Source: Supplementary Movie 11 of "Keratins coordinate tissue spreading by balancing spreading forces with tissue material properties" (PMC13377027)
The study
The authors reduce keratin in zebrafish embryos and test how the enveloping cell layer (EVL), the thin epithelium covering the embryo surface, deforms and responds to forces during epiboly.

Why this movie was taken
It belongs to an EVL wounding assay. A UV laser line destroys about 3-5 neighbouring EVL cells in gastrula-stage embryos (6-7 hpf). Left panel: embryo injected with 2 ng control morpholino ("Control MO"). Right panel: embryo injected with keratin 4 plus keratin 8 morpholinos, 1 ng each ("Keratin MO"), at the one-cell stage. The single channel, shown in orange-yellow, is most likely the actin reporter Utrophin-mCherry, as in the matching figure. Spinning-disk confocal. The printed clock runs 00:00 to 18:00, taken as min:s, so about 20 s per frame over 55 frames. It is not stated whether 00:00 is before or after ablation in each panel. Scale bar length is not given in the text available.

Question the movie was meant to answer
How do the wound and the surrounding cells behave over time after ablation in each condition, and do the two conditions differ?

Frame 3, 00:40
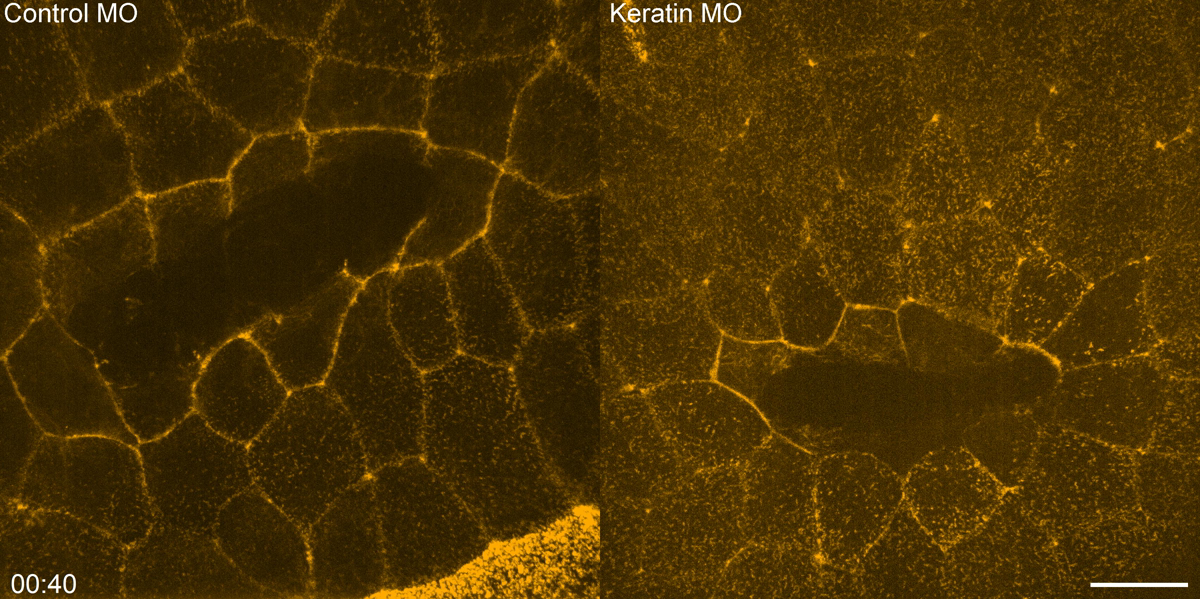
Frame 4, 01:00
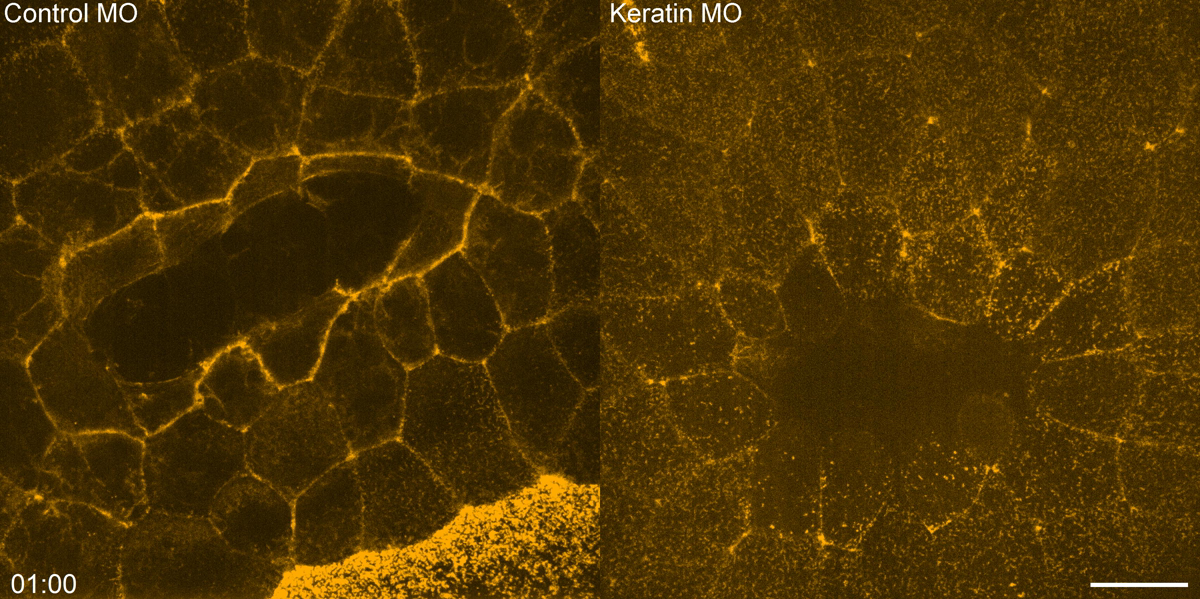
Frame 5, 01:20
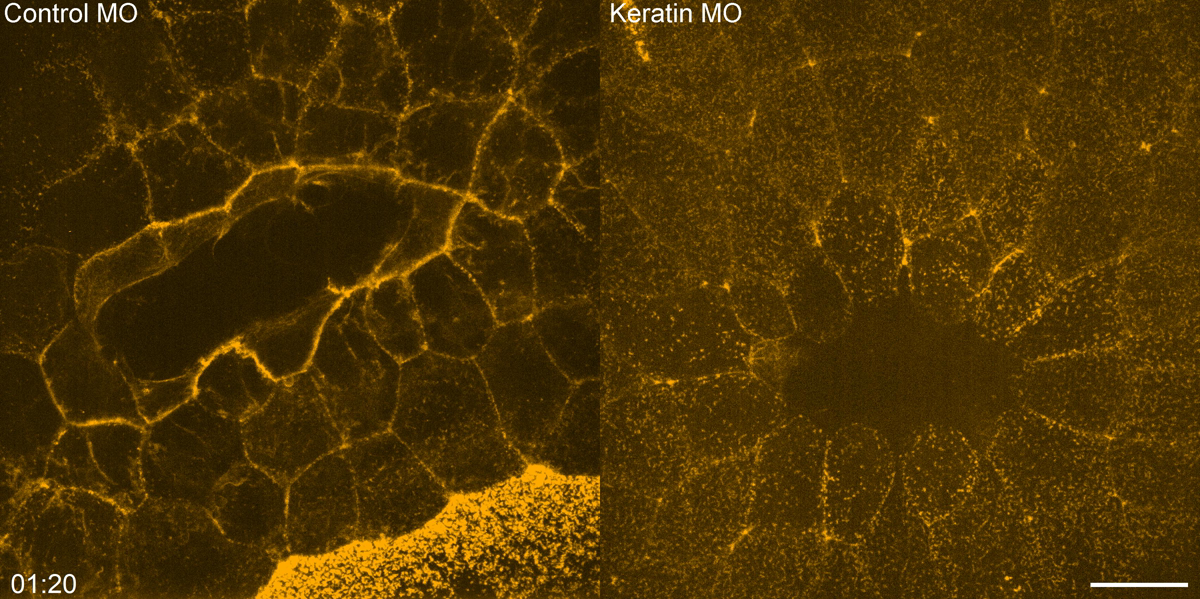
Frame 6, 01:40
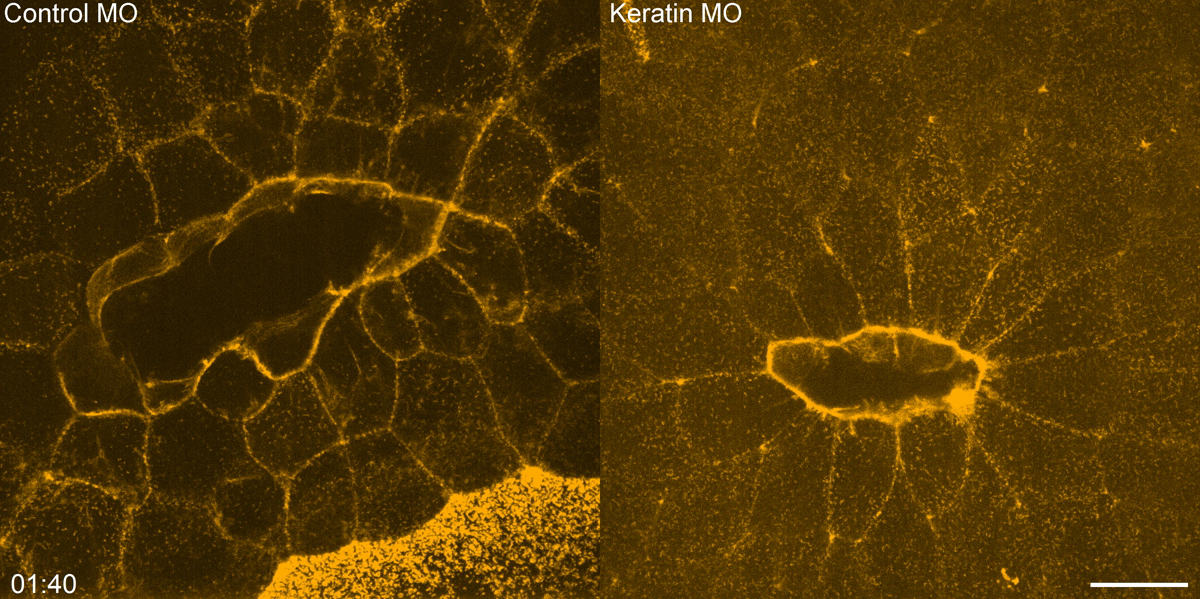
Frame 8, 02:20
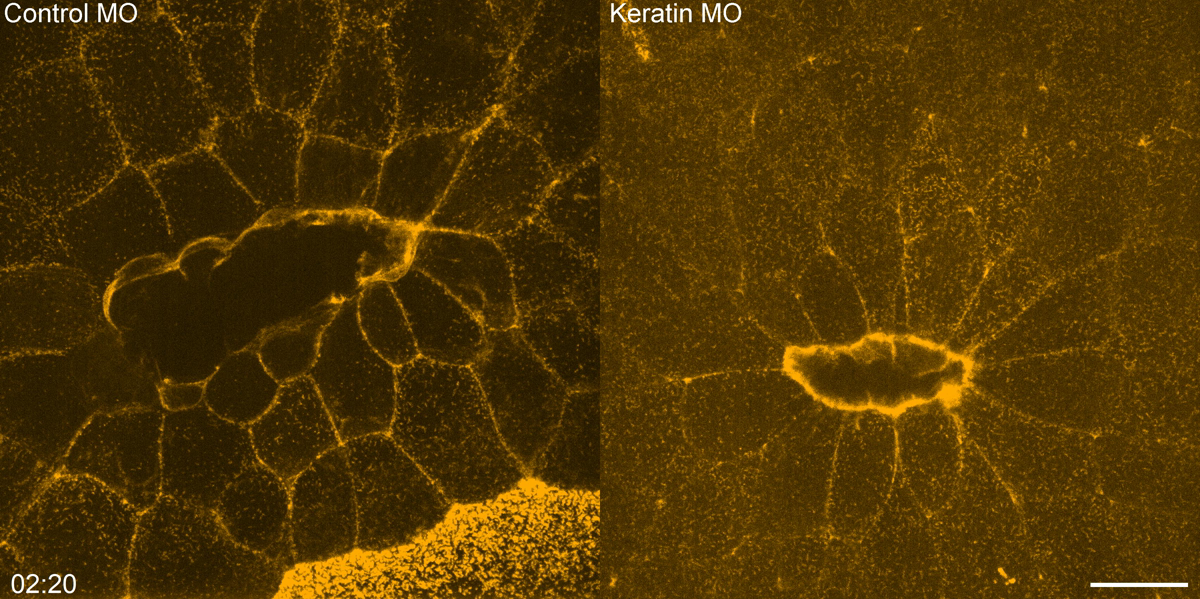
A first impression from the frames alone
Uncut cells far from the wound swap apical actin specks for sharp junctional actin, shrink, then recover within about two minutes. Seen: by 00:40-01:00 many uncut cells lose apical specks, their borders become thin continuous lines, several shrink and the yolk cortex is drawn in. By 02:00-02:20 bright specks are back and the cortex starts to slip back. The response is larger and briefer than the wound-rim contraction. Inference: a spreading calcium or Rho signal briefly redirects actin from apical protrusions to junctions. Established: laser wounds trigger multi-row calcium waves in other epithelia. A focus change could explain part of the speck loss, but not the area change or the cortex movement.

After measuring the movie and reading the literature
Skin cells far from wound shrink at once
In one control zebrafish embryo, all ten tracked uncut skin cells, up to about 80 µm from a laser cut, shrank and lost at least half of their surface actin dots within about a minute; only two of the ten regained the dots and none regained its size by four minutes.

Missing tests first: the signal, myosin activity and z-position cannot be measured here, and there is no second control embryo; Movie 10 is the same one. What follows describes ten uncut cells in one embryo.

After the laser line kills several EVL cells, uncut cells 23-81 µm away change within a minute. All ten shrank: nine to 0.52-0.66 of starting area by 01:20, the marginal cell to 0.81. All ten lost at least half their apical actin specks, rim cells first, J and K one to two frames later. Borders sharpened at least 1.3-fold in 5 of 7 measured cells.

The first reader's 'then recover' is mostly wrong for tracked cells: 0 of 10 regained area and 2 of 10 regained specks by 03:40. Fixed bands beyond 20 µm do refill with specks by 02:00-02:20, partly because new cells move into view, and some outer cells re-expand.

An active contraction best fits the early phase. The first post-cut step is small outward recoil. In the next, inward speed rises with distance, 0.23 to 0.45 µm/s, and all ten cells shorten both towards and around the wound. The paper's passive cable model instead predicts steep decay by row (Fig 6F-H), while its own measured control flow stays high to 130 µm (Fig 4F, n = 23). Later, nine of ten cells shorten around the wound, but only two lengthen clearly towards it, so a switch to passive stretching is only weakly shown. Focus change may contribute: keratin sharpness drops 13% at 00:40, but it does not return when specks do. Passive release of tension is not excluded; my hole-area test failed. Within-cell tracking is modest in one step (0.39-0.80).

The keratin-MO embryo shows no far speck dip and flow decaying to near zero, but it lacks a pre-cut frame and tracks poorly. Crispants have low flow even beside the wound (Supp Fig 4C-D); morphants, however, retain mid-range closure flow (Fig 4F). Whether keratin affects signal, contraction or transmission is untested.

The paper plots the long-range flow and attributes it to viscosity; I found no description of speck loss or cell shrinkage. Nearest known work is transient ATP/lysate-driven contraction of Xenopus embryonic epithelium, with multi-row calcium and actin waves in wounded Xenopus gastrulae. This is a new case of that kind. It matters mainly because, if confirmed, flow range after wounding would not be a clean readout of tissue viscosity.

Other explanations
1. FOCUS SHIFT or apical surface leaving a 5-10 µm stack (about 10% as main cause; may contribute). For: keratin fine contrast drops 13% at frame 3; thin deeper-looking lines at frames 4-6. Against: contrast stays at 0.335-0.348 through frame 15 while specks return in J and K; loss is staggered between neighbouring cells; it cannot shrink 10 of 10 cells in two directions. Test needed: z-stacks, not available.
2. PASSIVE TRANSMISSION of rim pull through a keratin-viscous sheet, the paper's reading (about 12% as sole cause of the early phase). For: morphants and crispants show shorter or weaker flow (Fig 4F, Supp Fig 4D). Against: shrinkage around as well as towards the wound, and speed rising with distance, opposite to the model's decay.
3. PASSIVE SHORTENING of a pre-stretched EVL after tension loss (about 12%). For: the margin is drawn in. Against: the first post-cut step is outward recoil of 0.07-0.15 µm/s with almost no areal strain; shrinkage follows one frame later. Hole-widening test failed, so not excluded.
4. DIRECT LASER/HEAT EFFECT on uncut cells (under 5%): cells up to 81 µm away respond, later than rim cells.
5. CODEC/SPLICE ARTEFACT (under 2%): the keratin channel shows the same shrinkage.

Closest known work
NEAREST, opened: PMC12516192. Xenopus embryonic epithelium contracts transiently when given lysate of wounded embryos, ATP or UTP; onset 10-20 s, lasting 30-90 s, via P2Y2, F-actin and myosin II. Same: damage-linked contraction of uncut epithelium, timing of onset. Differs: frog, perfused; no peg loss; and here area does not relax in the 10 cells by four minutes.
Opened: PMC10918254. Xenopus gastrula wounds give a multicellular calcium wave and apical F-actin rise (about 30 s, 12-27 µm/s), then lasting junctional actin. Same: multi-row actin response, junctional gain. Differs: apical actin rises rather than specks being lost.
Abstract only: PMC3629559 (Drosophila calcium flash several rows deep), PMC5665469 (zebrafish extrusion ring), PMC7535935 (keratin stabilises microridges). PMC2789981 not available.
Left as new: peg loss plus two-way shrinkage in uncut zebrafish EVL cells, in one embryo.

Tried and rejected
Movie 10 as replicate: same embryo. Earlier statement that cells clearly stretch radially after 01:40: withdrawn to 2 of 10 cells. Earlier inclusion of cell A among strong border rises: withdrawn (1.2-fold). Hole-area test of passive release: segmentation fragmented, failed. Yolk-texture focus control: mask empty. Keratin gain as new expression: mean rises but area x mean does not in 6 of 7 cells (K about 1.1), so compaction suffices. Spread speed: not claimed. Strain at 80-100 µm, frame 3 to 4 (+12% radial), counters uniform contraction there; likely yolk/edge contamination but unproven. Non-wound and simulated movies not opened.

